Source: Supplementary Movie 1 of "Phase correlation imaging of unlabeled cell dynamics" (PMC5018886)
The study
The authors image living, unlabelled cells with a quantitative phase microscope (SLIM) and compute, at each pixel, how long the phase fluctuations stay correlated in time. Phase is proportional to local dry mass density.

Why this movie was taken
It is part of the basic demonstration of the method on untreated A549 human lung adenocarcinoma cells, kept at 37 °C and 5% CO2 with a 40X/0.75NA objective. It is a single-panel overlay: red is the phase image (brighter means larger phase); green is the correlation time map (brighter means longer correlation time, i.e. slower fluctuations). Neither colour is a fluorescent label. For A549 cells the paper describes acquisition at 8 frames/s for up to 4 min, with each map computed from 100 phase images in a window slid along the stack. The real time between movie frames is not stated, and there is no clock, scale bar or structure label in the frames shown.

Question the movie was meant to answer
How are phase and correlation time distributed across the cell, how do they relate to each other, and do they change over time?

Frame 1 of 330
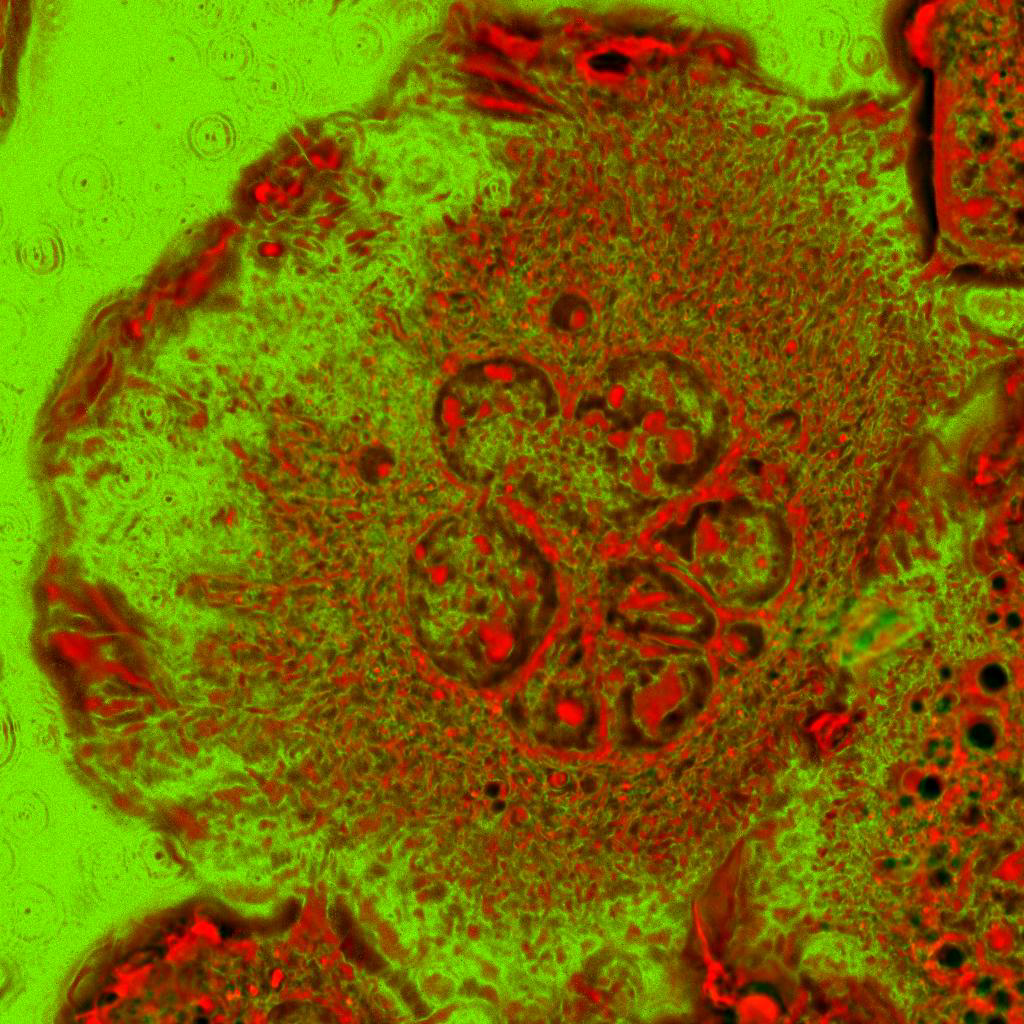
The central A549 cell is a spread, giant epithelial tumour cell with several nuclei or deeply divided nuclear lobes clustered at its centre. Dense bodies inside them are probably nucleoli, rich in RNA and protein; three or four small round bodies nearby, some with a dense spot, may be micronuclei. Such nuclear abnormality commonly follows failed cytokinesis or chromosome missegregation, but its origin is not seen here.

Around the nuclei lies crowded, granular and thread-like cytoplasm, probably mitochondria, vesicles and endomembranes. It gives way to a smooth, probably thin lamella toward the free margin, where dense folds suggest actin-driven ruffles. Neighbouring cells press in, one packed with round vesicles or droplets.

Motors, cytoskeletal remodelling and diffusion constantly move this mass; correlation time reports how long the local phase pattern persists. The experiment asks whether dense and thin regions differ in that persistence, and whether it changes.

At this point the cell looks spread and intact. Correlation time is long in the lamella, intermediate in the paler nucleoplasm of several nuclei, and shorter in organelle-rich cytoplasm. It is shortest in both extremes of phase: the dense nucleoli and ruffles, and the neighbour's very low-phase round bodies. Average phase is almost equal in medium, lamella and cytoplasm, so the image shows local contrast rather than thickness. Cell-free medium also scores long, so fixed background may inflate values in the lamella. One frame cannot show direction of movement.

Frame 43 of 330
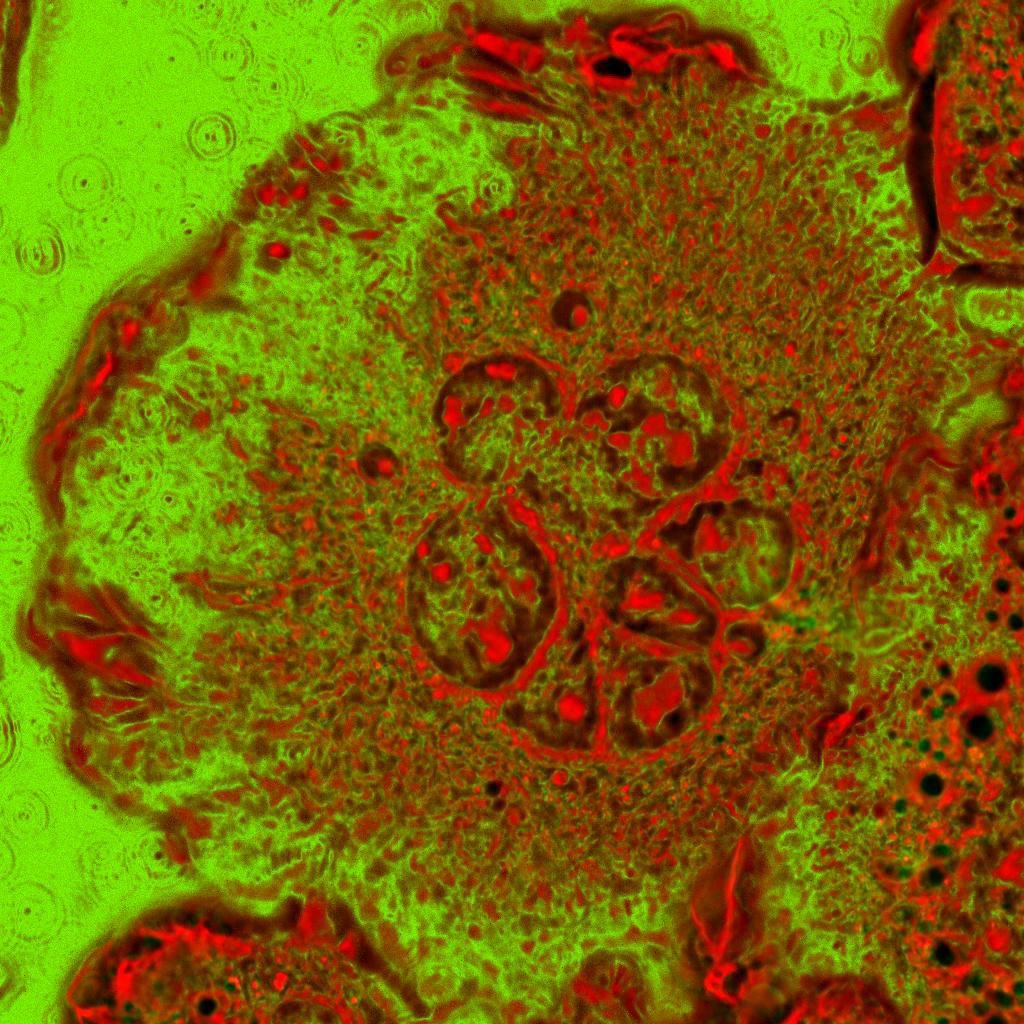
The giant cell is remodelling its edge while its interior holds its architecture. Along the free margin, dense folds have changed shape: a thin flap now projects beyond the upper edge, the ruffle on the opposite flank bulges further out, and some dense clumps between them have thinned. Folds along the borders with neighbouring cells have also shifted or sharpened. Actin polymerising under the membrane, with retraction by myosin and membrane tension, probably drives this cycling; the cell as a whole does not advance. Such reshaping fits the ruffles' persistently short correlation times.

The nuclei, their nucleoli and the small round bodies stay almost in place, probably held by the surrounding cytoskeleton, and the neighbour keeps its droplets. The lamella remains slow and the organelle-rich cytoplasm faster, so this contrast is stable so far.

A blurred patch drifts from the neighbour's border toward the nuclei, probably out-of-focus material; the new streaks in the adjacent nucleus may come from it rather than from chromatin.

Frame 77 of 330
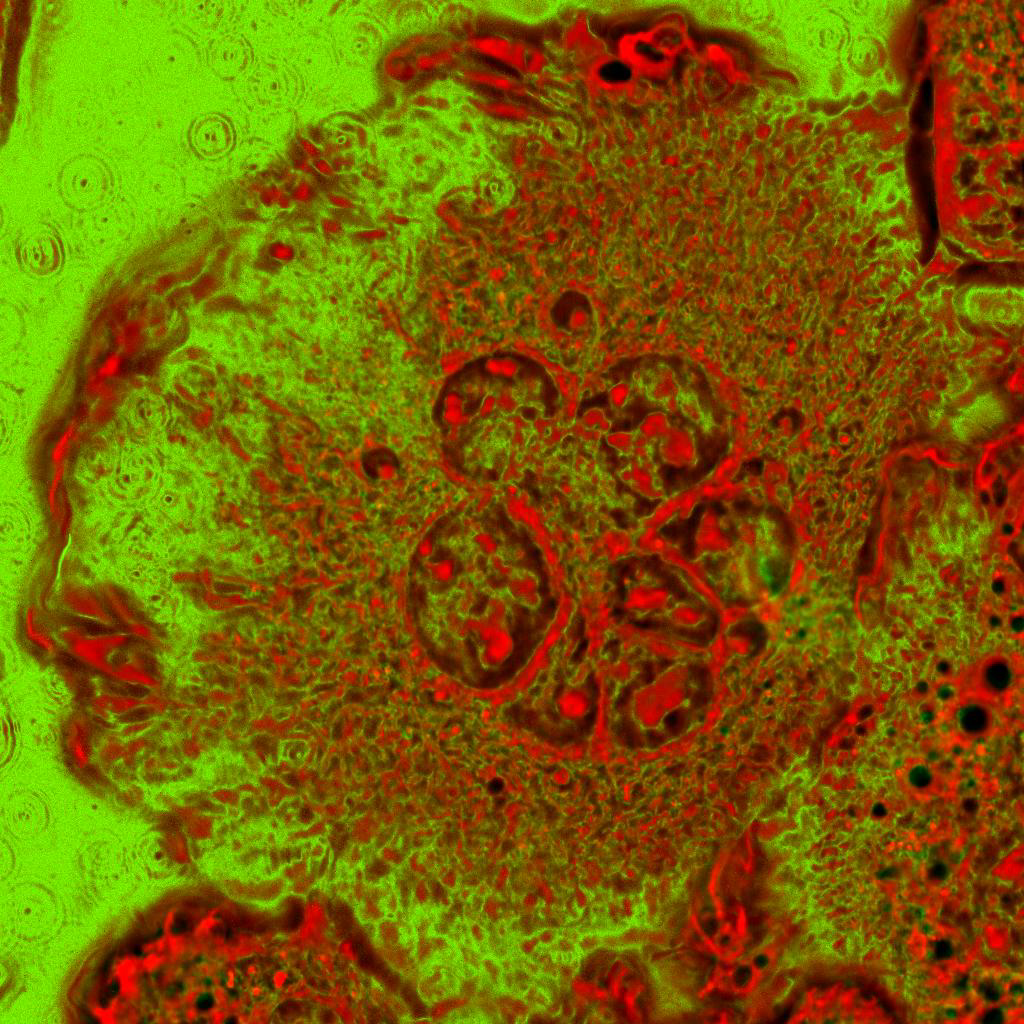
The cells keep ruffling, some folds curl into cups, and one low-phase space now leaves its fold. At the lower border, where the giant cell meets the vacuolated neighbour, a round space buds beside a second, larger one in the base of a fold, detaches and starts moving away, covering about a seventh of a nuclear width by this frame. This is what a closed macropinocytic cup would do: actin-built walls seal around medium and the new vacuole moves off. A dye or sealing marker would be needed to prove that it holds medium.

On the giant cell's upper edge, the projecting flap has become a loop around a round low-phase space, beside one that was already present; neither moves inward. Along the side margin, dense clumps flatten into thinner veils, so the folds turn over while the outline barely advances.

The neighbour's round bodies shift slightly and separately. Their low phase makes fluid-filled vacuoles likelier than lipid droplets, since lipid should raise phase.

The blurred patch crosses onto the adjacent nucleus without deforming its outline, supporting out-of-focus material rather than moving chromatin. The nuclei stay put, and the slow lamella and faster cytoplasm keep their contrast.

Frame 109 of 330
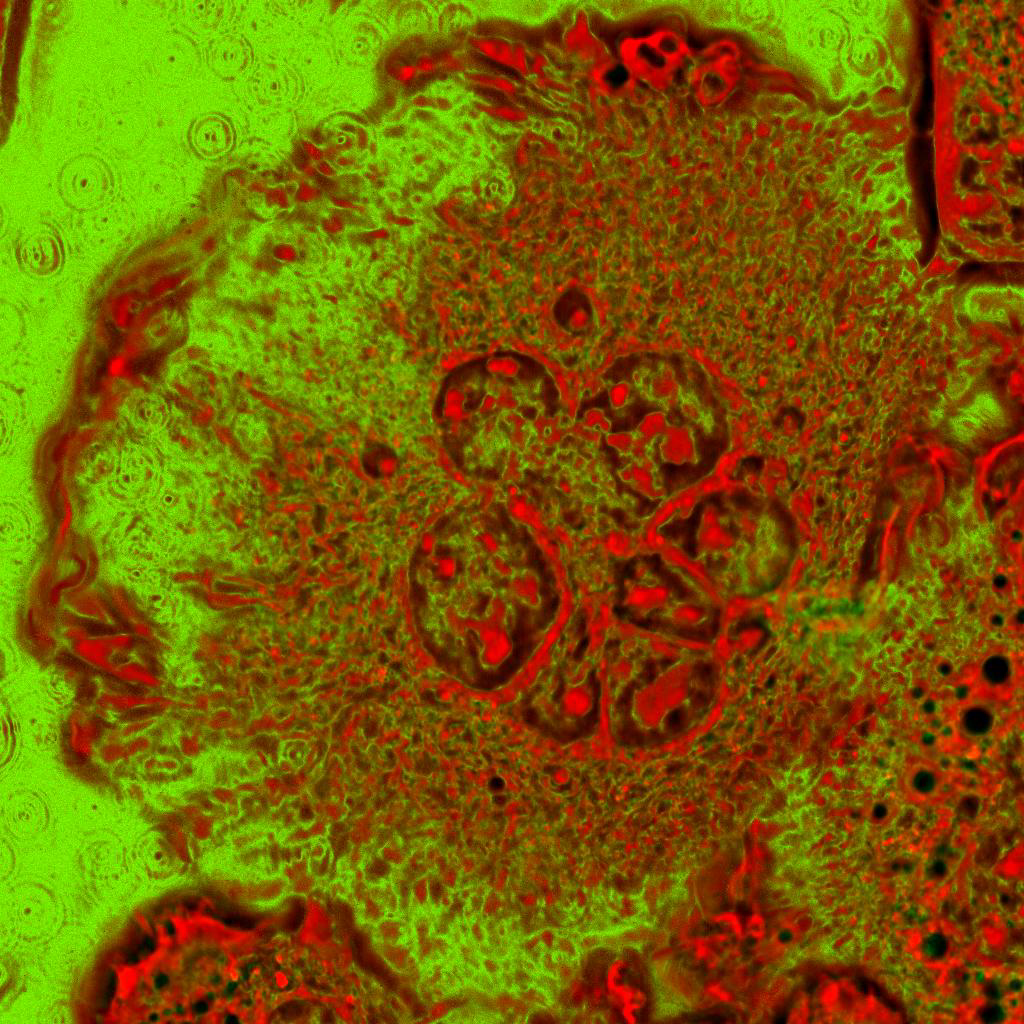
At the lower border, the newly detached low-phase vacuole travels on, about a quarter of a nuclear width further from its fold and toward the vacuolated neighbour's interior. It stays round and very low in phase, so fluid uptake by macropinocytosis is now a likely explanation there, although its contents are not labelled. The fold it left reorganises: the larger space beside it pales and shrinks, either collapsing or changing focus.

Elsewhere the folds follow different courses, as expected if actin assembles and disassembles locally at each one. On the giant cell's upper edge, the cup walls thicken and a second ring becomes distinct, while the round low-phase space beside them shrinks. At the side margin, a thin fold buckles into a curl as a dense clump nearby spreads into a veil. Along the other borders, one fold broadens and bends over as others flatten.

The blurred patch reverses, leaving the nucleus and moving back toward the neighbour while the nucleus stays put. This favours loose material above the cells over directed transport inside them. The neighbour's older vacuoles jostle by small, differing amounts, and the slow lamella still contrasts with the faster organelle-rich cytoplasm.

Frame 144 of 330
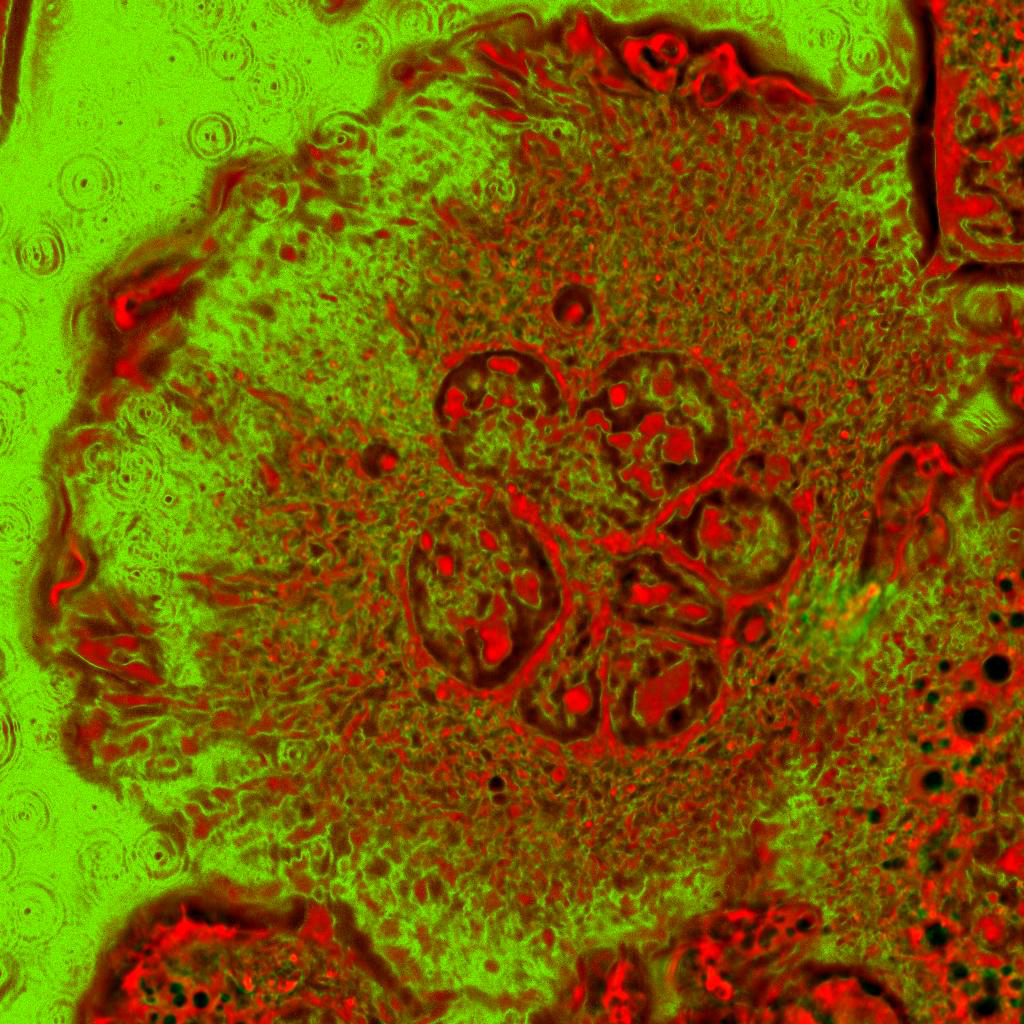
The giant cell keeps recycling its marginal folds while its nuclear cluster barely moves, suggesting that actin remodelling is concentrated at the edge. On the upper margin, the open low-phase space beside the cups shrinks and disappears. The paired openings persist, one now a narrow slot and the other a round, thick-walled ring; the separate cup next to them also thickens. The lost space may have been engulfed or emptied outward; no vesicle is seen leaving it, so neither is shown. Along the side margin, one broad fold narrows into a dense rod around a small low-phase space, and the curled fold becomes a compact hook.

At the lower border, a ruffle fades while a vesicle-filled flap spreads beside it. The detached vacuole keeps moving ahead of this flap, and smaller low-phase spaces now follow behind it, as if the ruffle had produced a series of vacuoles.

Near the nuclei, one small body changes from a smear to a rounded profile with a dense spot, and the spot in another shifts toward its centre. These bodies may be turning or changing focus, and could still be micronuclei. The blurred patch changes tilt repeatedly without carrying nearby organelles along, fitting a loose, elongated body tumbling above the cells. The slow lamella and faster cytoplasm keep their contrast.

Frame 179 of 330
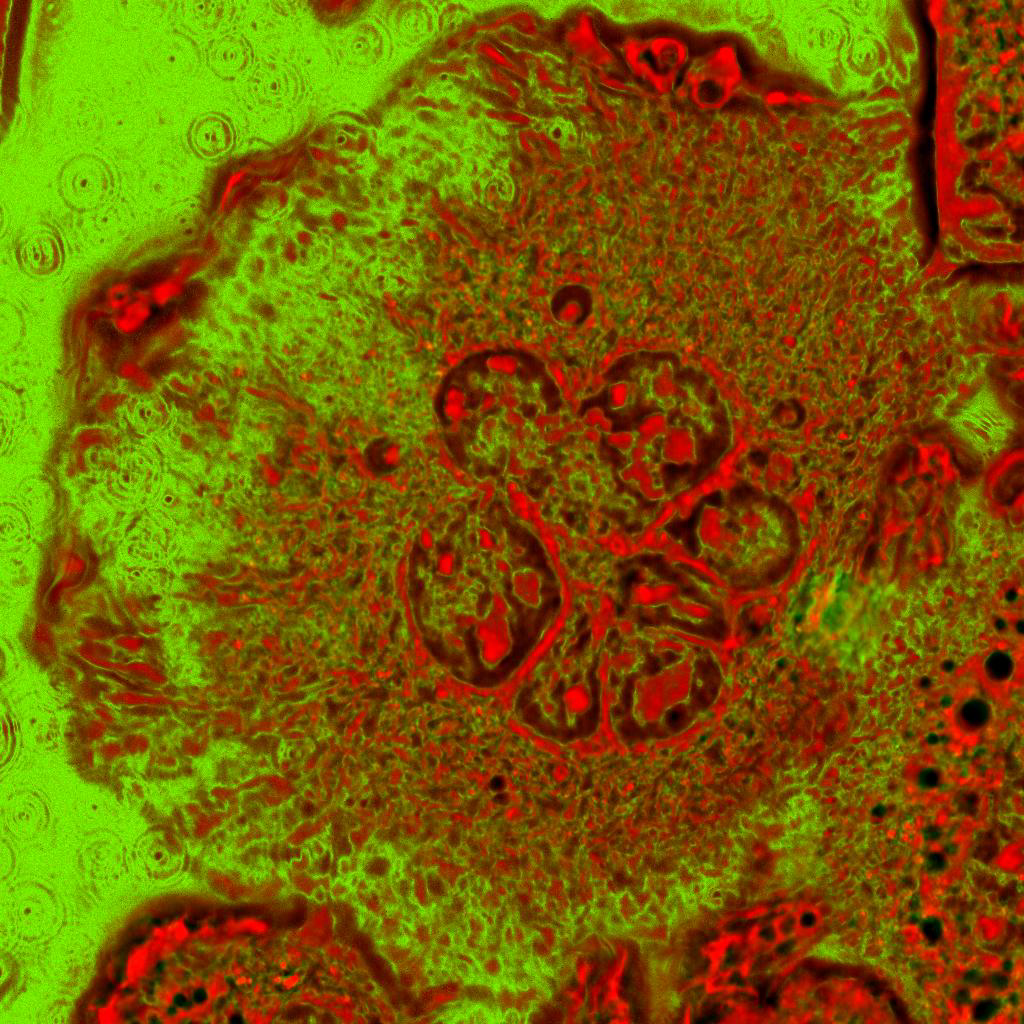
The giant cell keeps rebuilding its cups and folds without advancing its edge. On the upper margin, the slot and the thick-walled ring persist side by side, while the separate cup beside them rises into a dense peak above its round space and the fold next to it thins. Along the side margin, the dense rod becomes a knot of clumps around small openings, and the hook flattens into a blunt fold. Local actin assembly probably curls membrane here as it relaxes there. No space leaves the giant cell's margin for the interior, so uptake there remains unproven.

At the lower border, the vesicle-filled flap becomes denser and its low-phase spaces stand out more clearly. The vacuole that left this fold earlier slows, moving only slightly, so its travel is uneven. At the right-hand neighbour's border, one looped fold thickens into an irregular mesh.

The nuclei hold position. One small body beside them gains a ringed profile, while another loses its rounded outline, which again fits turning or focus change. The blurred patch swings more upright and drifts back toward the nuclei, so its path still looks undirected. The slow lamella and faster cytoplasm keep their contrast.

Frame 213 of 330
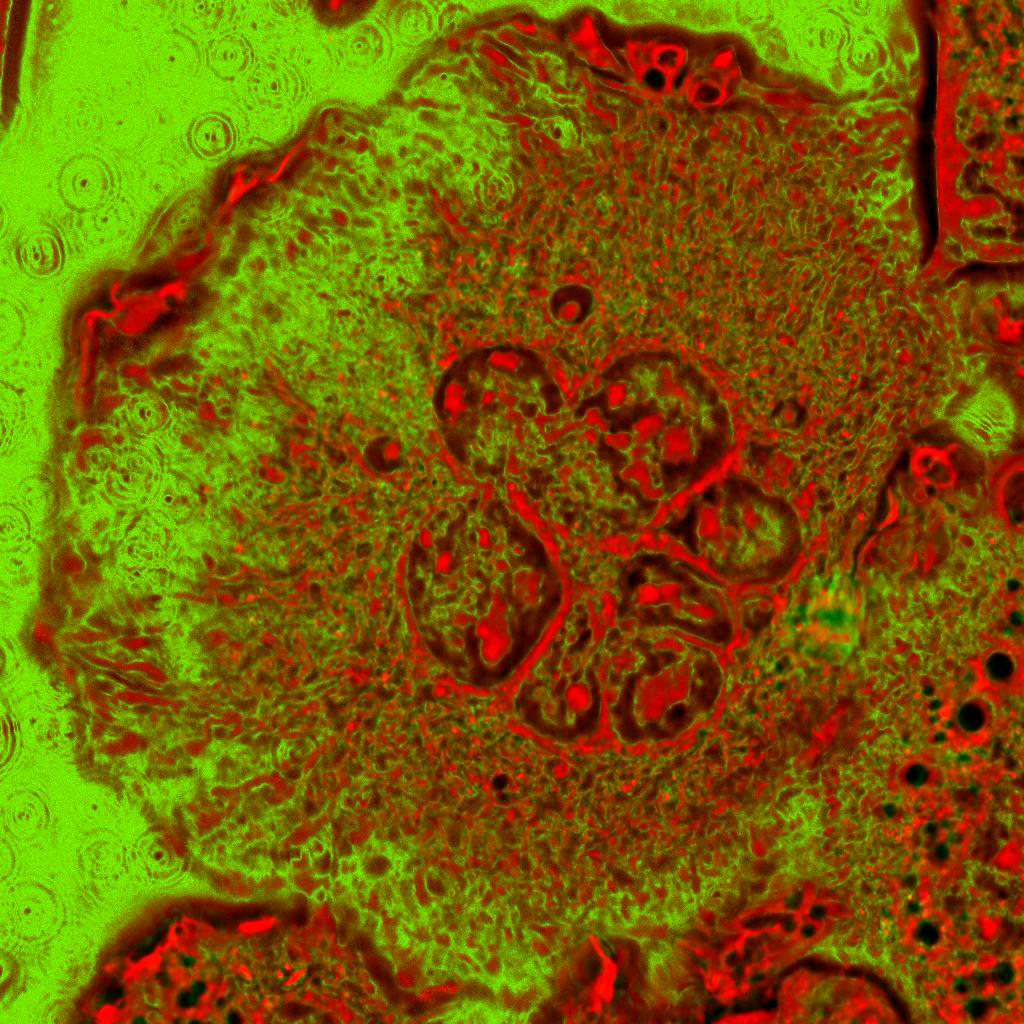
The giant cell keeps reshaping its folds, and two of its margins now hold compact low-phase spaces. On the upper margin, the slot beside the thick-walled ring widens and rounds into a very low-phase space, while the separate cup narrows. Rounding is expected when curling membrane encloses fluid, but sealing cannot be seen. Along the side margin, the knot of clumps merges into one dense mass with a sharp ridge, probably where actin-rich membrane folds over itself, and a small low-phase notch forms at the mass's inner end. On the margin below, older dense folds thin into streaks, so ruffling fades there as it builds elsewhere.

At the lower border, the detached vacuole moves on slightly, now with two others close by and a long low-phase slot behind. At the right-hand neighbour's border, the irregular mesh thins into a veil, leaving a compact ring and a narrow strand. Between the nuclei and the vacuolated neighbour, a diffuse dense patch gathers into a short ridge, perhaps a ruffle on the upper surface or at the overlap between cells.

The nuclei hold position. The blurred patch's streaks turn from steep to nearly crosswise with little displacement, again fitting a loose body rotating. The slow lamella and faster cytoplasm keep their contrast.

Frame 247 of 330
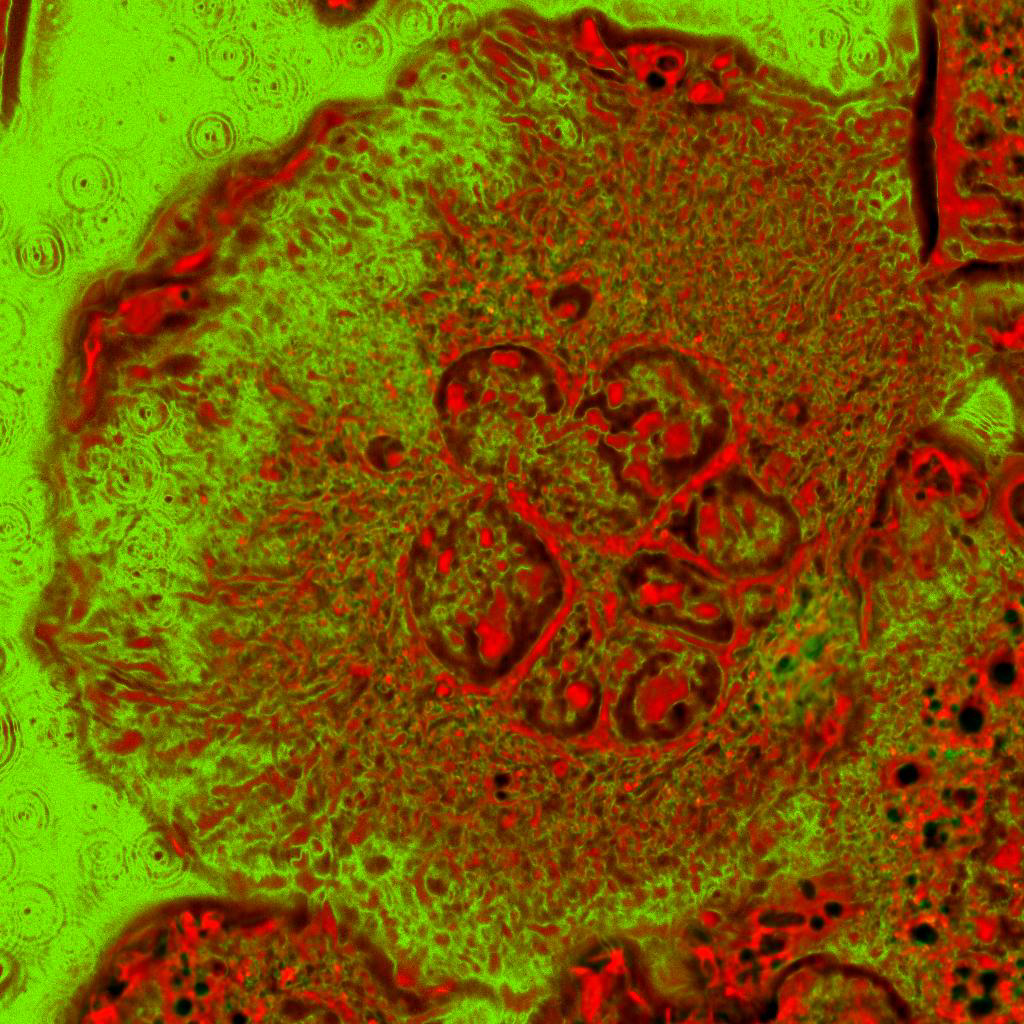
The giant cell appears to enclose a small space in its side margin. The notch at the inner end of the dense mass becomes a round low-phase spot fully ringed by dense material, and the spot then sits at the mass's inward-facing edge. This sequence fits a macropinocytic cup closing, though sealing itself is not reported. The sharp ridge nearby softens and denser folds form on either side of it, while the older folds on the margin below almost disperse.

On the upper edge, the cup beside the thick-walled ring loses its opening and becomes a solid dense clump, while the ring and its very low-phase neighbour persist. Actin-rich walls probably folded together; collapse or engulfment would both fit.

At the lower border, the leading vacuoles move further from their fold toward the neighbour's interior. At the right-hand neighbour's border, the compact ring expands into a mesh with several small openings, while the thin strand lengthens toward the vacuolated cytoplasm. The short ridge near the nuclei steepens, sharpens and opens into a small loop, which strengthens the case for a surface ruffle.

The blurred patch spreads and fades, probably as the loose body moves further out of focus. The nuclei and the slow-lamella, faster-cytoplasm contrast hold steady.

